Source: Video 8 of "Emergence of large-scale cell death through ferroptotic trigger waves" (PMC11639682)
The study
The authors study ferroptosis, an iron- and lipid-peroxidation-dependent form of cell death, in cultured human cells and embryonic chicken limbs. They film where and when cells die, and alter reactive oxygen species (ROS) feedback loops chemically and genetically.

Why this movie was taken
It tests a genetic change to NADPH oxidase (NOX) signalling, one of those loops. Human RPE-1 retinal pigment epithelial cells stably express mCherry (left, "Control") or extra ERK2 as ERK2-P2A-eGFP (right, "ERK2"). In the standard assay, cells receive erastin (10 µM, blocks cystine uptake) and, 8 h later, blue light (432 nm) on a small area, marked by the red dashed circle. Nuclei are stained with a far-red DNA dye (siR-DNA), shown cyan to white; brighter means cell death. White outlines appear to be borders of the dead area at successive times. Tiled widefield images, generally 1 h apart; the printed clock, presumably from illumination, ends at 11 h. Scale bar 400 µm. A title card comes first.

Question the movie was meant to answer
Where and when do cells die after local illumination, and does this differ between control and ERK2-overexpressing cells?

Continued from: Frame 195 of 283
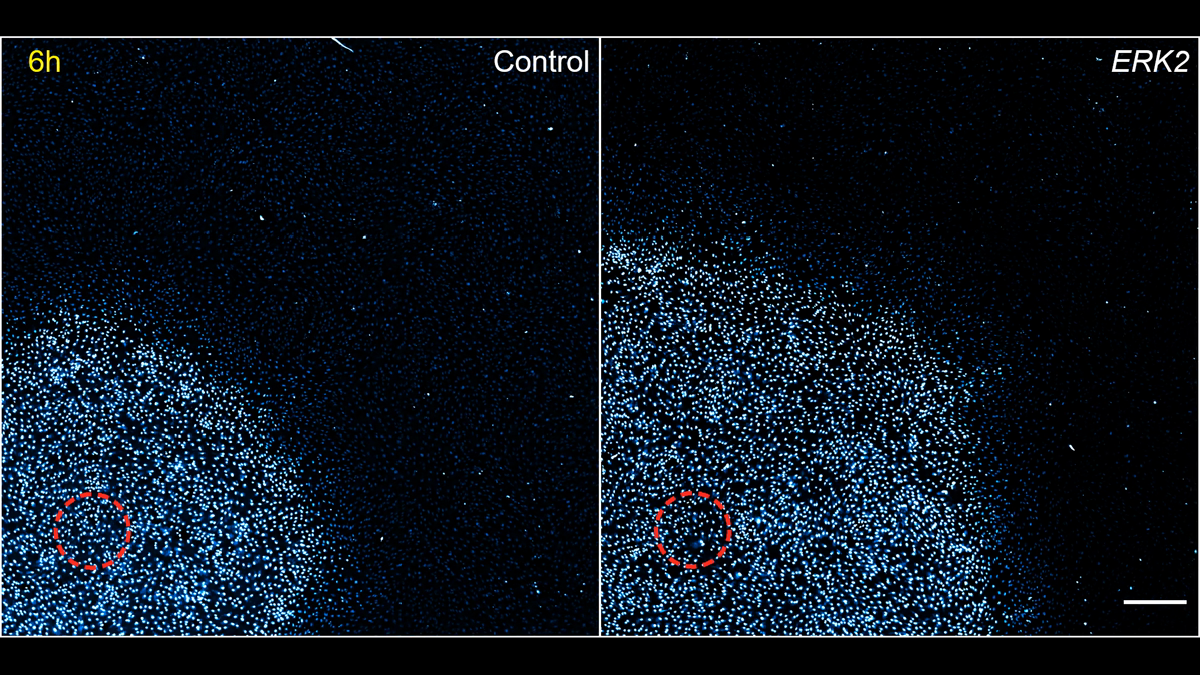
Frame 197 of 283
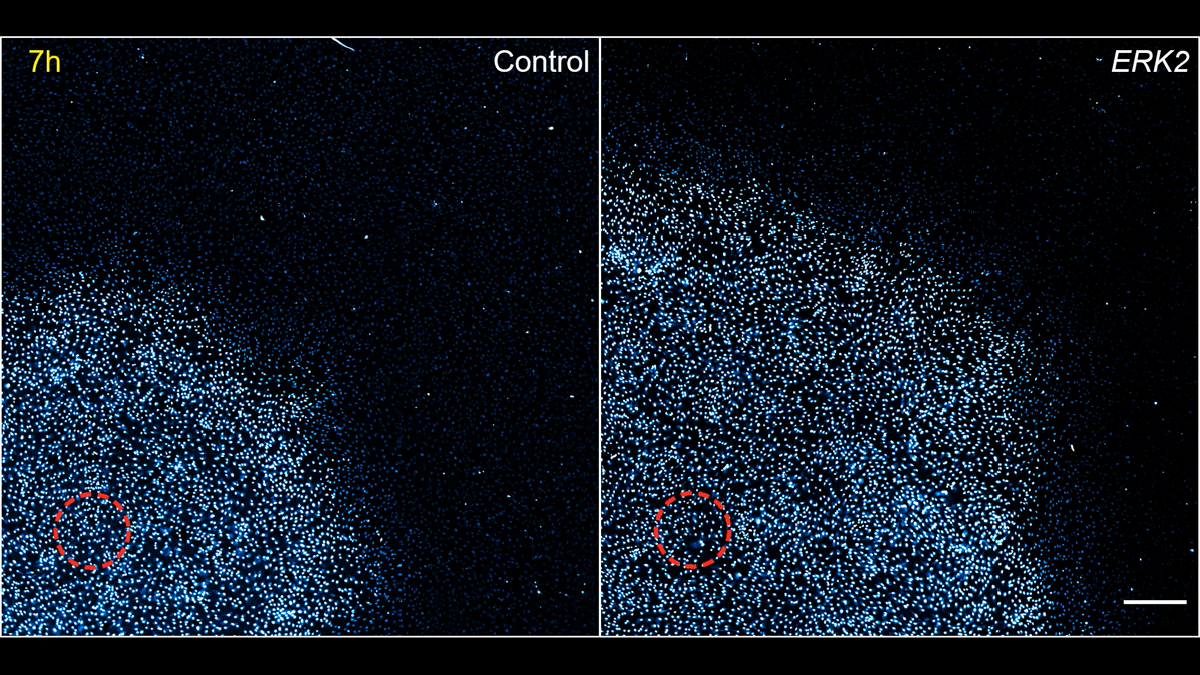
Ferroptosis is still sweeping outward through both RPE-1 sheets, and the ERK2 lead has again widened. Nuclei that were partly raised with siR-DNA at 6 h are now fully bright, and cells beyond them have begun to brighten. The control front gained about 200-250 µm, close to recent hours, and lies roughly 1.6-1.7 mm from the circle's centre. The ERK2 front gained about 350-400 µm along most of its arc, reaching about 2.2-2.3 mm.

The lead is now about 0.65 mm, and ERK2 cells appear to propagate death about 1.5 times faster. A head start at the trigger alone would leave a constant gap, so a growing one points to faster cell-to-cell relay. Stronger NOX-driven feedback would probably do this, although clone differences in glutathione reserve remain possible. Distant cells stay dim, so longer erastin exposure alone is not yet producing this death.

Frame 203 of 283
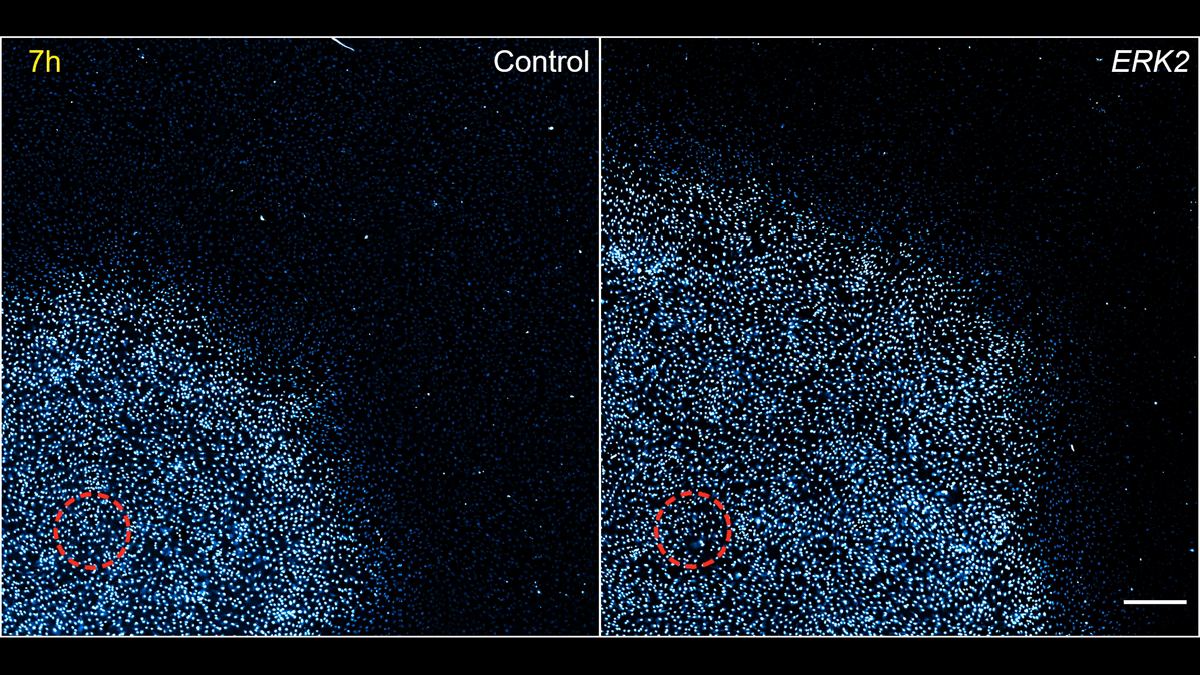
Neither RPE-1 population visibly changed, because this is still the 7 h image: the same nuclei are bright with siR-DNA and the same partly raised cells line both margins. The hold does not mean ferroptosis has paused.

Averaged since 2 h, when both dead zones were similar in size, the control front has advanced about 240 µm per hour (roughly 4 µm/min) and the ERK2 front about 370 µm per hour (roughly 6 µm/min). This averages out the uneven hourly steps and supports a speed ratio near 1.5. Because both populations started dying at about the same time, extra ERK2 seems to act mainly on relay between cells rather than on the light trigger. Stronger NOX-driven ROS feedback is a likely cause, but differences between the two lines in glutathione reserve remain possible.

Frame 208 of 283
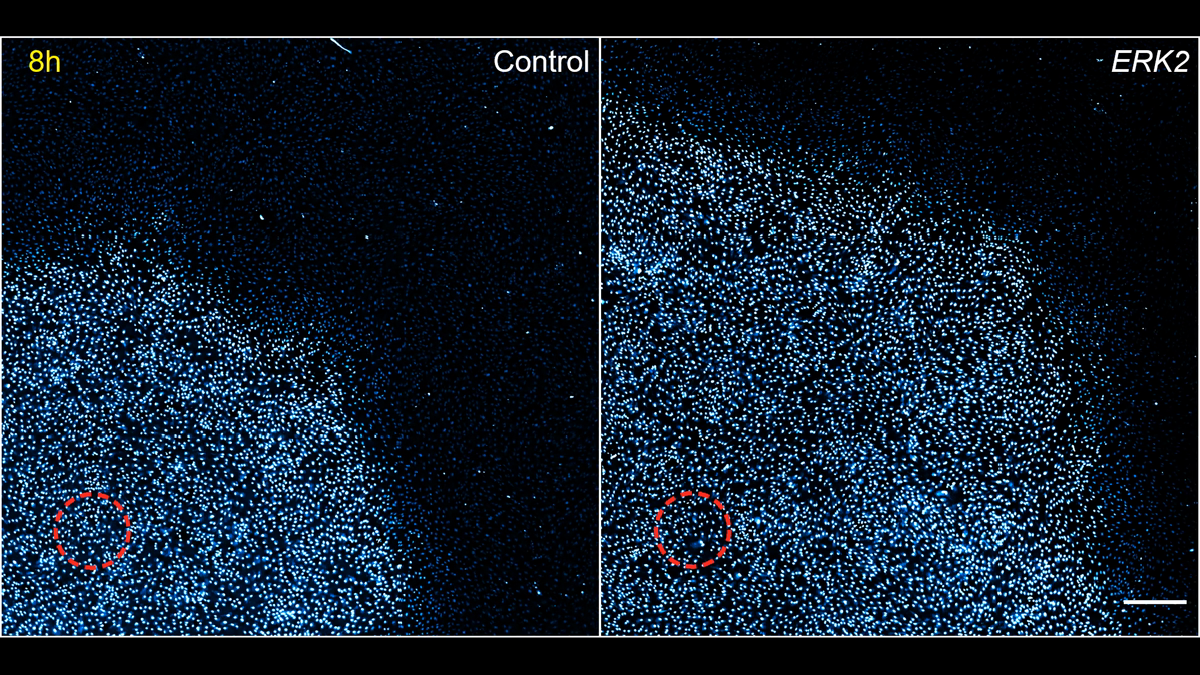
Ferroptosis has taken another step outward in both RPE-1 populations, and again the ERK2 cells gained more ground. Along the ERK2 front, nuclei that were only partly raised with siR-DNA at 7 h are now almost all fully bright, and the next band of cells has begun to brighten. This front gained roughly 350-400 µm and lies about 2.5-2.8 mm from the circle's centre.

The control front advanced less evenly, perhaps 200 µm on one flank and 300 µm on another, reaching about 1.8-2.0 mm. Control cells along the slower flank may be sparser or hold more glutathione, so relay there takes longer, but one hourly step cannot show which.

The lead is now nearly 0.8 mm. Its continued growth supports faster relay in ERK2 cells, probably through stronger NOX feedback, rather than a head start. Neither front is fading with distance, as expected if newly recruited cells renew the signal, and the farthest cells remain dim.

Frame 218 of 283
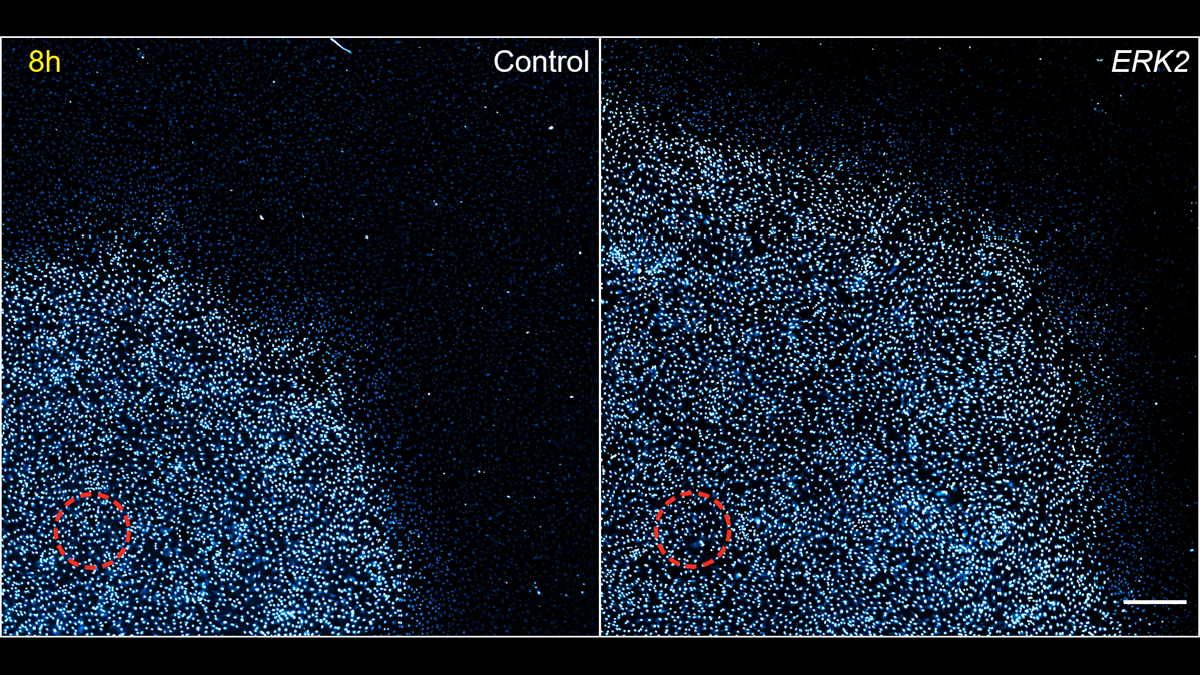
Neither RPE-1 population has visibly changed, because this is still the 8 h image: the same nuclei are bright with siR-DNA and both margins are where they were. The hold does not mean ferroptosis has paused.

The still image does show how complete the killing is. Few, if any, dim nuclei remain among the bright ones behind either front, so extra ERK2 seems to change how fast death spreads rather than what fraction of cells die. That fits an all-or-none switch, in which almost every glutathione-depleted cell fires once its neighbours do.

The control front still lies at a similar distance from the trigger in all visible directions, about 1.8-2.0 mm, so the uneven last step has barely distorted the wave, and local differences in density or glutathione probably matter little overall. Averaged since 2 h, controls have advanced about 240 µm per hour and ERK2 cells about 370, a ratio near 1.5.

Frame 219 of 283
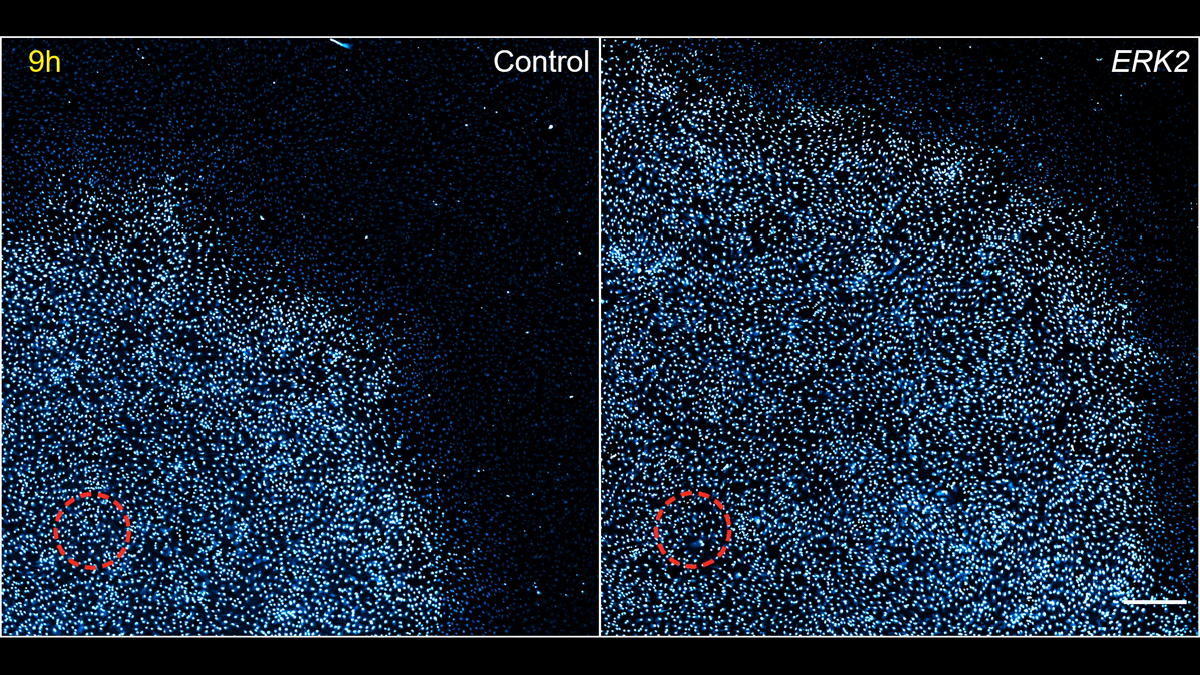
Ferroptosis has taken another full step outward in both RPE-1 populations, about 3 mm from the trigger in the ERK2 sheet, with no sign of fading. ERK2 cells that were partly raised with siR-DNA at 8 h are now almost all fully bright, and that front gained roughly 350-400 µm, reaching about 2.9-3.2 mm. Cells beyond a narrow sparse strip at its former edge have also died, so a short gap in the sheet does not stop the signal.

The control front gained about 220-300 µm over most of its arc and nearer 350-400 µm on the flank that lagged in the last hour, reaching roughly 2.0-2.3 mm. That flank now bulges where a cluster of brightened nuclei had stood out at 8 h, perhaps because cells there are denser or hold less glutathione. A slow step followed by a long one suggests the delay was local and did not weaken the wave.

The lead is now about 0.85 mm, still growing though by less than in the hour before. The trend supports faster relay with extra ERK2, probably through stronger NOX feedback. Cells far ahead of both fronts remain dim.

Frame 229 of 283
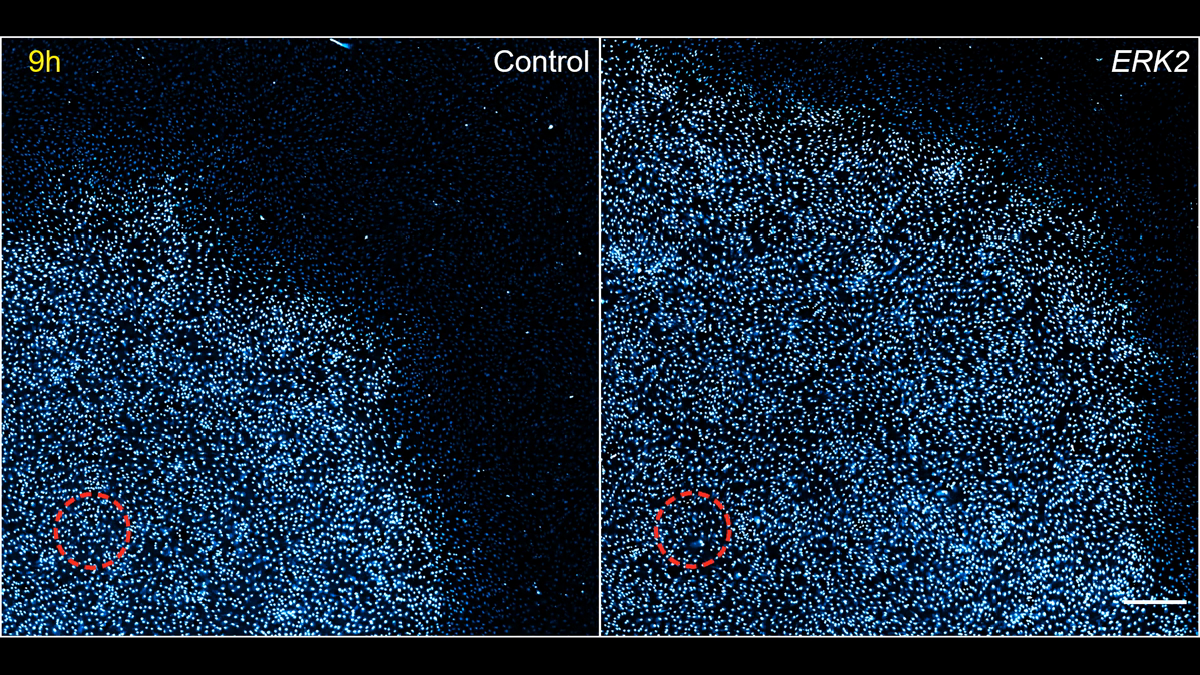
Neither RPE-1 population has visibly changed, because this is still the 9 h image: the same nuclei are bright with siR-DNA and both margins are where they were. The hold does not mean ferroptosis has stopped.

Averaged since 2 h, controls have advanced about 250 µm per hour and ERK2 cells about 375, a ratio near 1.5. Seven hours of advance therefore support faster relay with extra ERK2.

The still image also shows that cells killed hours ago near the trigger mostly keep discrete, whole nuclei instead of scattered fragments. That fits membrane rupture in ferroptosis better than apoptosis, although fine fragments would be hard to resolve at this scale.

The ERK2 front has nearly reached the edge of the imaged field, so from here its lead will be harder to measure and could be underestimated.

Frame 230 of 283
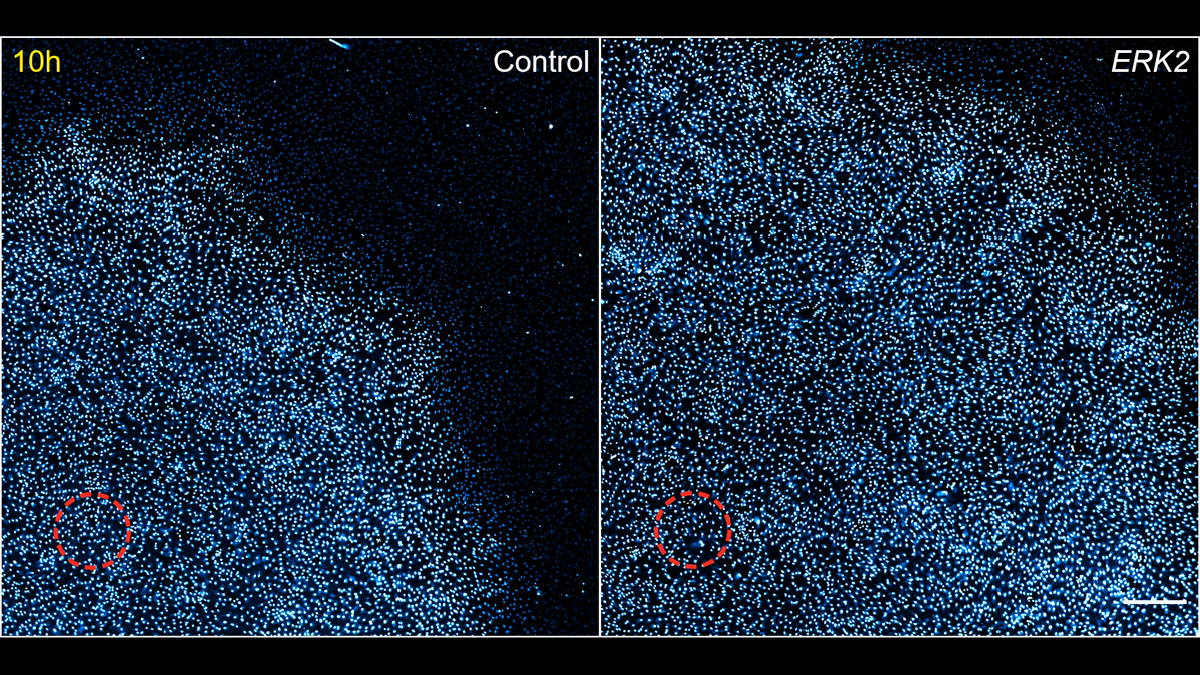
Ferroptosis has now overrun nearly the whole imaged ERK2 sheet, while many control RPE-1 cells are still alive. The partly raised ERK2 nuclei of the 9 h margin are now fully bright with siR-DNA, and the front has left the field on two sides, leaving dim cells mainly in the far corner. Along the diagonal, where it can still be measured, the front gained roughly 350-450 µm and lies about 3.5 mm from the circle's centre.

The control front gained about 220-300 µm over much of its arc, and about 350 µm on the flank around last hour's bulge, reaching roughly 2.3-2.6 mm. Cells that lagged beside the bulge have caught up, as expected if each dying cell pushes neighbours on all sides.

The lead along the diagonal is now just over 1.1 mm. Sustained growth in this gap again favours faster relay with extra ERK2, probably through stronger NOX-driven feedback, though ROS is not measured and line differences remain possible.

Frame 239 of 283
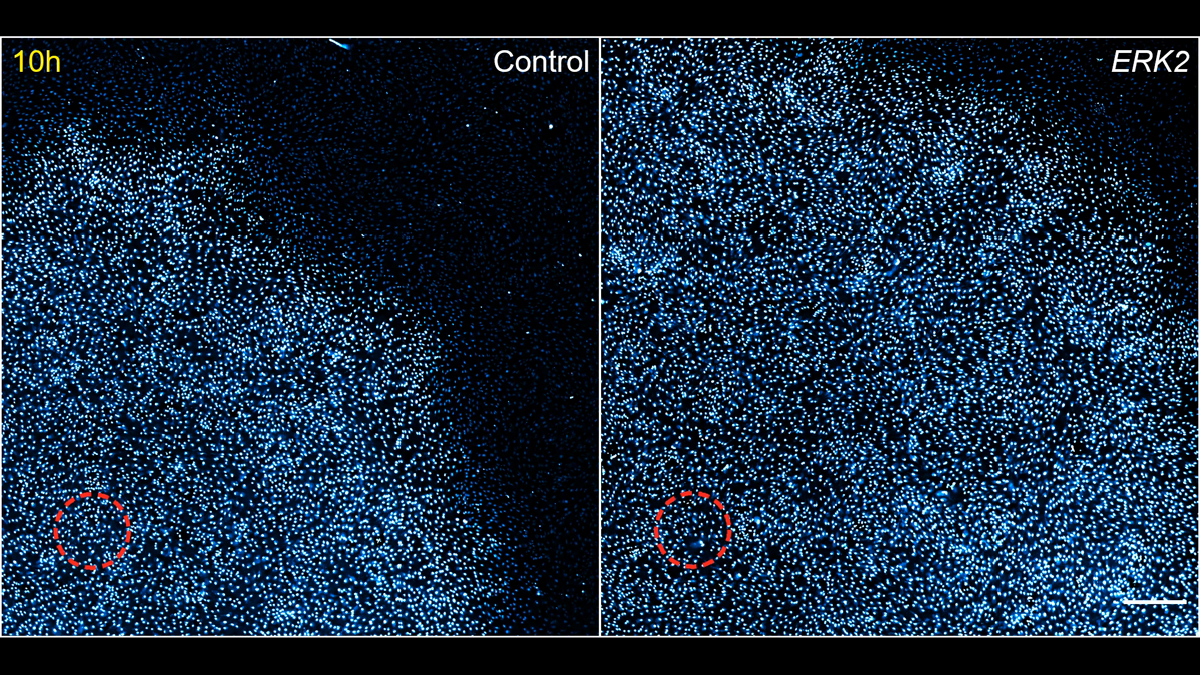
Neither RPE-1 population has visibly changed, because this is still the 10 h image: the same nuclei are bright with siR-DNA and both margins are where they were. The hold does not mean ferroptosis has paused.

The still image does show isolated bright nuclei among the living control cells ahead of the front, none ringed by brightening neighbours. Some have stayed bright in the same place since 0 h, far too long for mitosis, so they are probably dead cells or debris; others have come and gone within an hour or two and may have been dividing. If the lasting ones are dead cells, a lone death is not enough to ignite a new wave even after about 18 h of erastin. Starting one probably needs many adjacent cells oxidising together, as in the illuminated patch, so that ROS builds up faster than neighbours can clear it, unless these lone cells died in another way.

Averaged since 2 h, controls have advanced about 250 µm per hour and ERK2 cells about 380, a ratio near 1.5, in line with earlier averages. ERK2 therefore still appears to speed the relay.

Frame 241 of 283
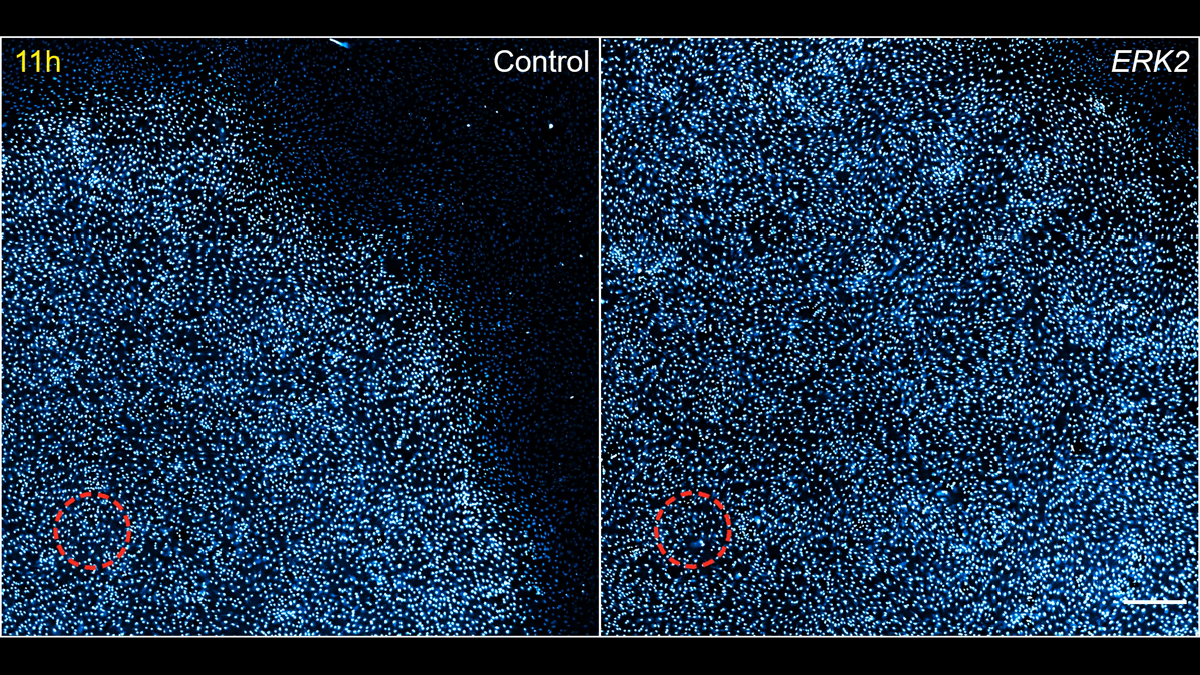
Ferroptosis has now claimed almost every ERK2 cell in view, sparing only a small far corner, while a broad band of control cells is still alive. In controls, nuclei partly raised with siR-DNA at 10 h are now fully bright, and a wide fringe of cells beyond them has begun to brighten. This front gained roughly 220-340 µm, a full step, reaching about 2.5-2.9 mm from the circle's centre, so the wave is not fading.

The ERK2 front gained about 300-400 µm along the diagonal, reaching about 3.8-4.0 mm, so its lead is now about 1.2 mm. From 2 to 11 h, averages remain near 250 and 380 µm per hour.

The surviving control cells have presumably had about 19 h of erastin too, so distance from the trigger, not drug exposure alone, sets when cells die. Nuclei are equally dense in the two sheets, just under 600 per mm², so crowding does not explain the faster line. Extra ERK2 probably shortens each relay step through stronger NOX feedback.

